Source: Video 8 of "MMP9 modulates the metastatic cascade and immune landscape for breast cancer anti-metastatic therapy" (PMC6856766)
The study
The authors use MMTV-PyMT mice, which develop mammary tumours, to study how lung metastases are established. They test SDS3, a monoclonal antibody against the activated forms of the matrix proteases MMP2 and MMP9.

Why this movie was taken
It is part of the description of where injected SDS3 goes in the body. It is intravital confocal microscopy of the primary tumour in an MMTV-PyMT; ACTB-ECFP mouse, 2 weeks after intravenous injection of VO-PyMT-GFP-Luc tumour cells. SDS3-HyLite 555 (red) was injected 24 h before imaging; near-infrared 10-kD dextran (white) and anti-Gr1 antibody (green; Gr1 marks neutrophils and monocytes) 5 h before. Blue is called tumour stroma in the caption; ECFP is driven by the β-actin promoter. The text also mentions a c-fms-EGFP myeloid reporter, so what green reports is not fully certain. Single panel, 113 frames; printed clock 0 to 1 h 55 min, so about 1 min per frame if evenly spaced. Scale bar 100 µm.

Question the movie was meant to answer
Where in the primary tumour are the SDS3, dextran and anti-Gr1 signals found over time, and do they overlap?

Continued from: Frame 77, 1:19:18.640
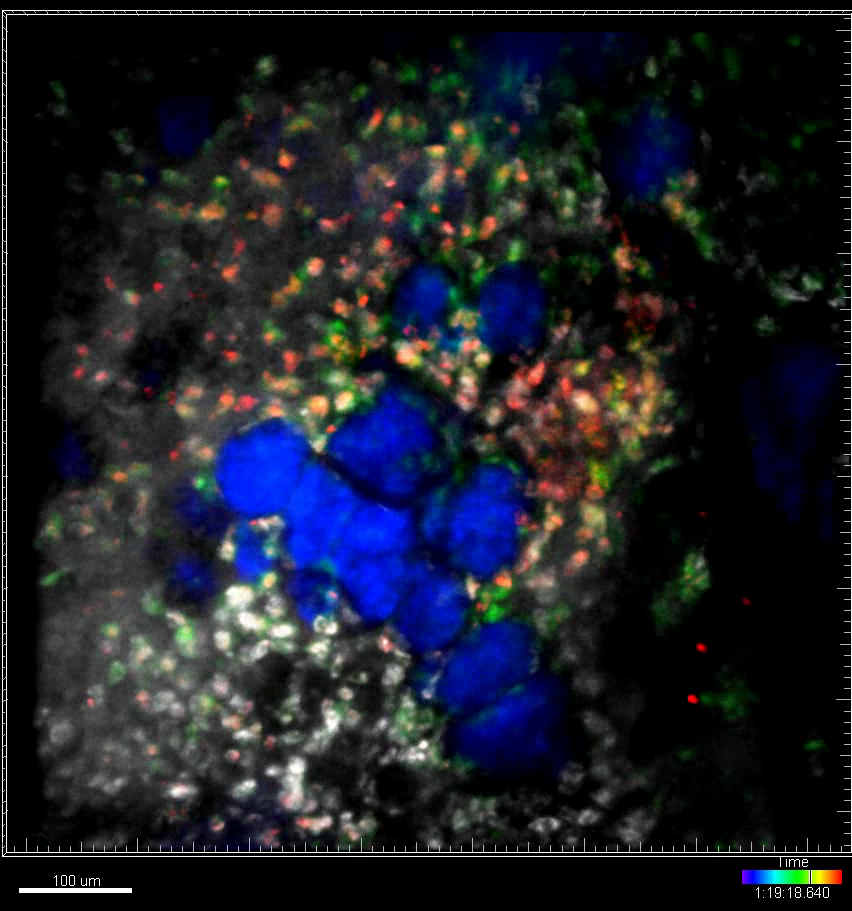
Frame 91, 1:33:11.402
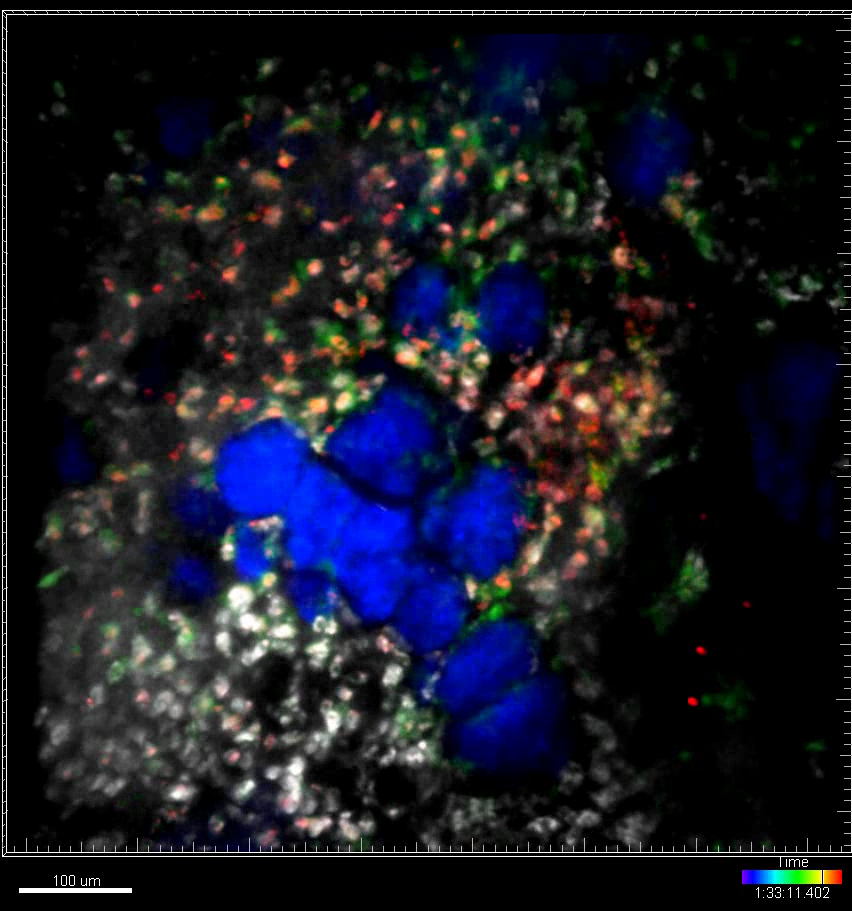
Free dextran keeps washing out of the interstitium, and the left side of the tumour is now resolving into individual dextran-retaining cells. Over these fourteen minutes the haze thins gradually in the upper-left tissue and, more slowly, lower down. Small pale spots emerge in place along the left margin, so clearance is probably revealing tracer already captured rather than cells arriving. Dextran spots around the former knot stay fixed and bright, with little sign of release or degradation.

The labels remain unevenly shared. The strongest dextran retainers, below the central ECFP bodies, hold comparatively little SDS3, and that tissue already held few SDS3 spots before dextran arrived, so dextran is not simply hiding it. SDS3 is concentrated above them and in the SDS3-rich patch. If general engulfment alone placed the antibody, the two should match better. Local active protease could explain the difference, but so could different vessel access 24 h ago.

Small anti-Gr1 cells keep crawling among the fixed ones, one covering about 75 µm in seven minutes along the left-hand ECFP bodies. The bright cluster between the right-hand and lower ECFP bodies stays put; crawlers near it may account for some of its changes of outline. Two populations therefore share the anti-Gr1 label: settled cells that hold several probes, and mobile cells with little SDS3 or dextran.

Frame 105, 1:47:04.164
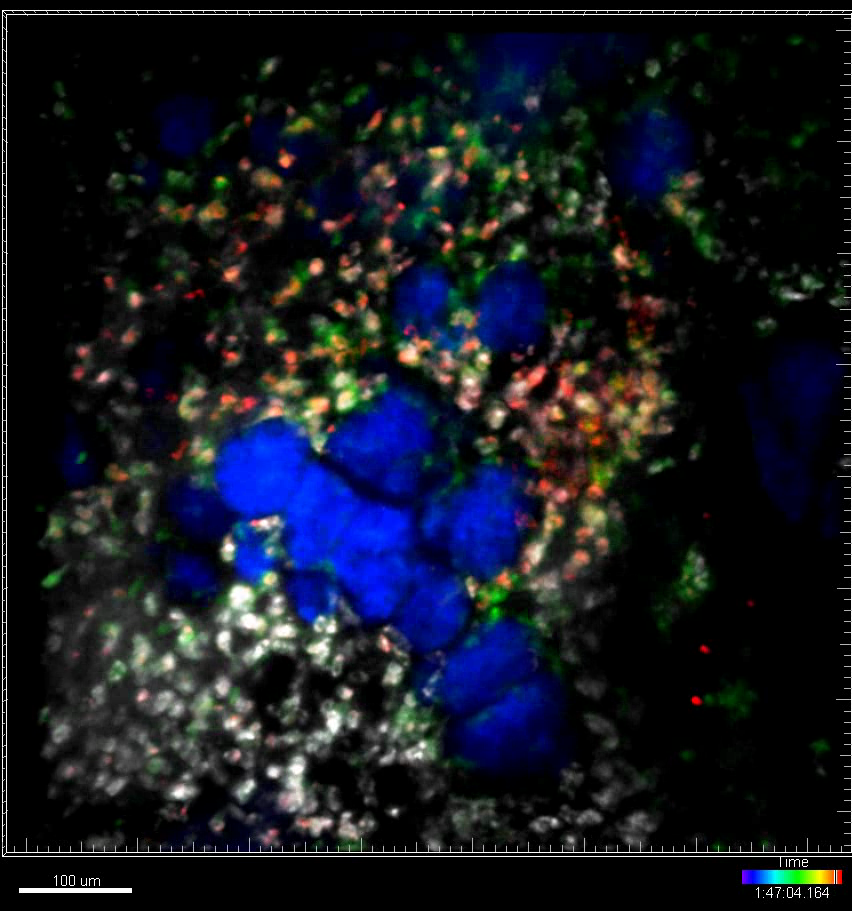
Most free dextran has now left the upper-left tumour, leaving mainly the fraction that cells have captured. Over these fourteen minutes the haze thins until the interstitium there is nearly dark, and the dextran-free gap on the left no longer stands out because the tracer around it has gone. Lower down the left side, haze persists but weakens, consistent with slower local drainage.

This makes the overlap test cleaner. Many upper-left SDS3 spots stay pale against the dark background, so haze cannot explain their dextran signal; the same cells probably engulfed or bound both probes. A few small or thin SDS3 spots still lack obvious dextran and could be matrix-bound antibody, or cells that took up little tracer. Dextran spots below the central ECFP bodies remain bright and fixed, still comparatively poor in SDS3.

The crawling anti-Gr1 cells are now easier to follow, and more are visible. On the left several trace an arc around dim ECFP bodies, one covering about 85 µm in thirteen minutes at 9 µm/min, as if following the tissue border or an unperfused vessel there. They pass dextran- and SDS3-loaded cells without visibly gaining either label, so in these cells Gr1 binding does not bring SDS3 with it.

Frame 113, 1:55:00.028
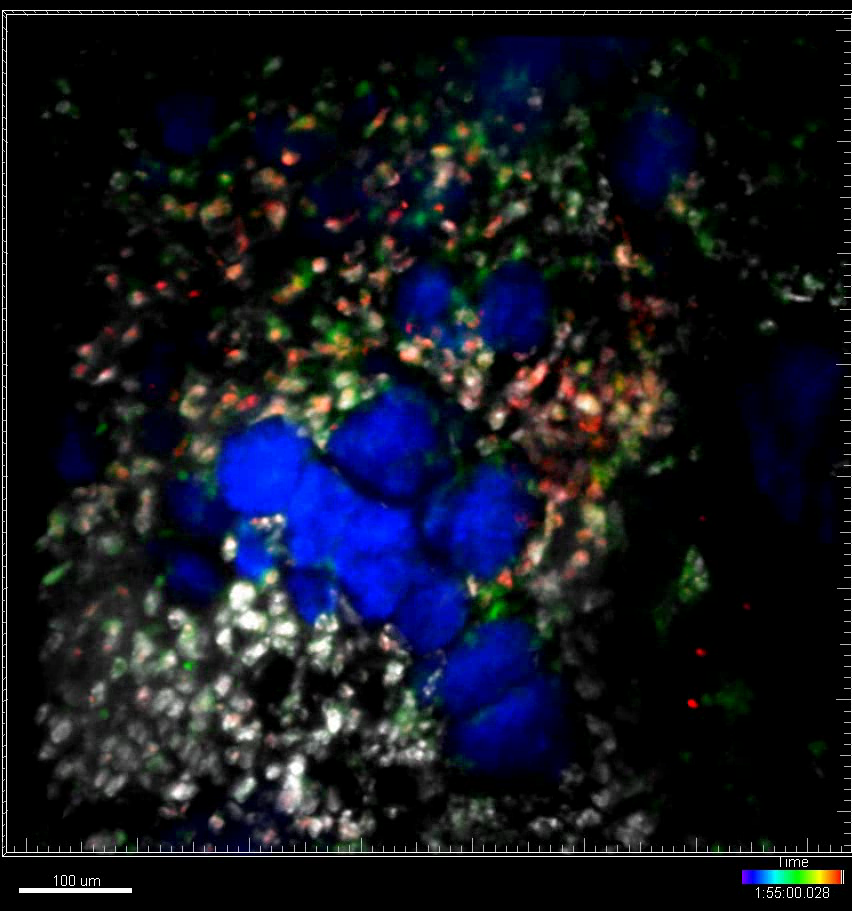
The tumour now holds two kinds of anti-Gr1 cell: settled ones, many sharing SDS3 and dextran, and small crawling ones with little of either. Over these eight minutes the crawlers keep moving around the ECFP bodies; one near the left margin covers about 65 µm in six minutes, and others pass over a dim ECFP body. Their shape and speed fit neutrophils, or perhaps monocytes. The settled cells fit resident macrophages, since they also retain dextran, but immobility alone does not exclude neutrophils, which can become sessile in developed tumours (PMC6603174). If the settled cells are macrophages, their anti-Gr1 signal could be the c-fms reporter, or antibody they engulfed.

The last free tracer drains slowly: the lower-left haze thins only slightly, and a few more cell-sized dextran spots become distinct there. The cells below the central ECFP bodies keep their dextran, with no visible release, and the ECFP bodies still exclude it. SDS3 spots keep their neighbours, including those in the SDS3-rich patch.

The three labels therefore overlap partly, in and around settled stromal cells. Stable overlap cannot by itself separate binding to active MMP2/9 from engulfment of SDS3.

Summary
The tumour contains settled stromal cells, probably mostly phagocytes, and small crawling anti-Gr1 cells between capillary-wrapped ECFP bodies. SDS3 was already held in spots between these bodies at 0:00, many sharing the anti-Gr1 signal, with a dense patch beside the central cluster. Between 0:04 and 0:07, in a gap without frames, dextran filled winding vessels and a vascular knot, more likely from a fresh injection than the dose listed at 5 h. It then leaked out; tissue haze peaked at about 0:18 to 0:20 as vessel signal fell. By about 0:38, cell-sized dextran spots had emerged around the former knot. They stayed put as free tracer drained, first from the upper-left tissue and more slowly from the lower left. Such retention fits engulfment, probably by macrophages. Anti-Gr1 signal dipped around 0:38 and recovered largely in place. From about 1:03, small anti-Gr1 cells were seen crawling at roughly 8 µm/min, more clearly as haze thinned.

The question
Partly answered. SDS3 and dextran are both held in and around settled cells between the ECFP bodies, and they overlap incompletely. SDS3 and anti-Gr1 overlap in many spots from 0:00, but the crawling anti-Gr1 cells carry little SDS3 or dextran, so the anti-Gr1 label covers at least two behaviours. SDS3 and dextran overlap can be judged only once haze clears: by 1:55 many SDS3 spots above the central ECFP cluster and in the dense patch are pale with dextran, while the strongest dextran cells below the cluster hold little SDS3. At 0:09 SDS3 lies mainly outside perfused vessels. Overlap in a merged projection does not prove that one cell holds both labels, cannot separate SDS3 bound to active MMP2/9 from SDS3 engulfed by phagocytes, and leaves the settled anti-Gr1 cells' identity uncertain.

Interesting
First, some anti-Gr1 cells crawl while others stay fixed for the whole movie. The tracks, up to about 85 µm, avoid neither ECFP borders nor loaded cells and do not favour the dextran-filled vessels. The speed matches neutrophils in other tumours (8.8 µm/min, PMC6603174), but monocytes are possible. I am confident of the movement, not of when it began, since haze and weak signal hide earlier crawling. Ly6G and Ly6C labelling with a faster frame rate would test it.

Second, dextran and SDS3 retention peak in different regions. About a third of the late dextran spots below the cluster coincided with SDS3 at 0:00, against about 85% in the upper-left tissue. General engulfment alone would predict a closer match, so protease activity, phagocyte type or vessel access may differ locally. The pattern is clear, its cause is not. Co-injecting a labelled isotype control, then staining sections for active MMP9, F4/80 and CD206, would help separate these.

Third, free dextran leaves the upper-left tissue by about 1:47 but lingers lower down. This could reflect uneven lymphatic drainage, denser matrix or heavier loading from the knot. I am confident of the difference, not of its cause. Photobleaching recovery of dextran and LYVE1 staining would test it. The ECFP bodies, probably tumour-cell nests, exclude dextran throughout; keratin 8 and perilipin staining would settle their identity.

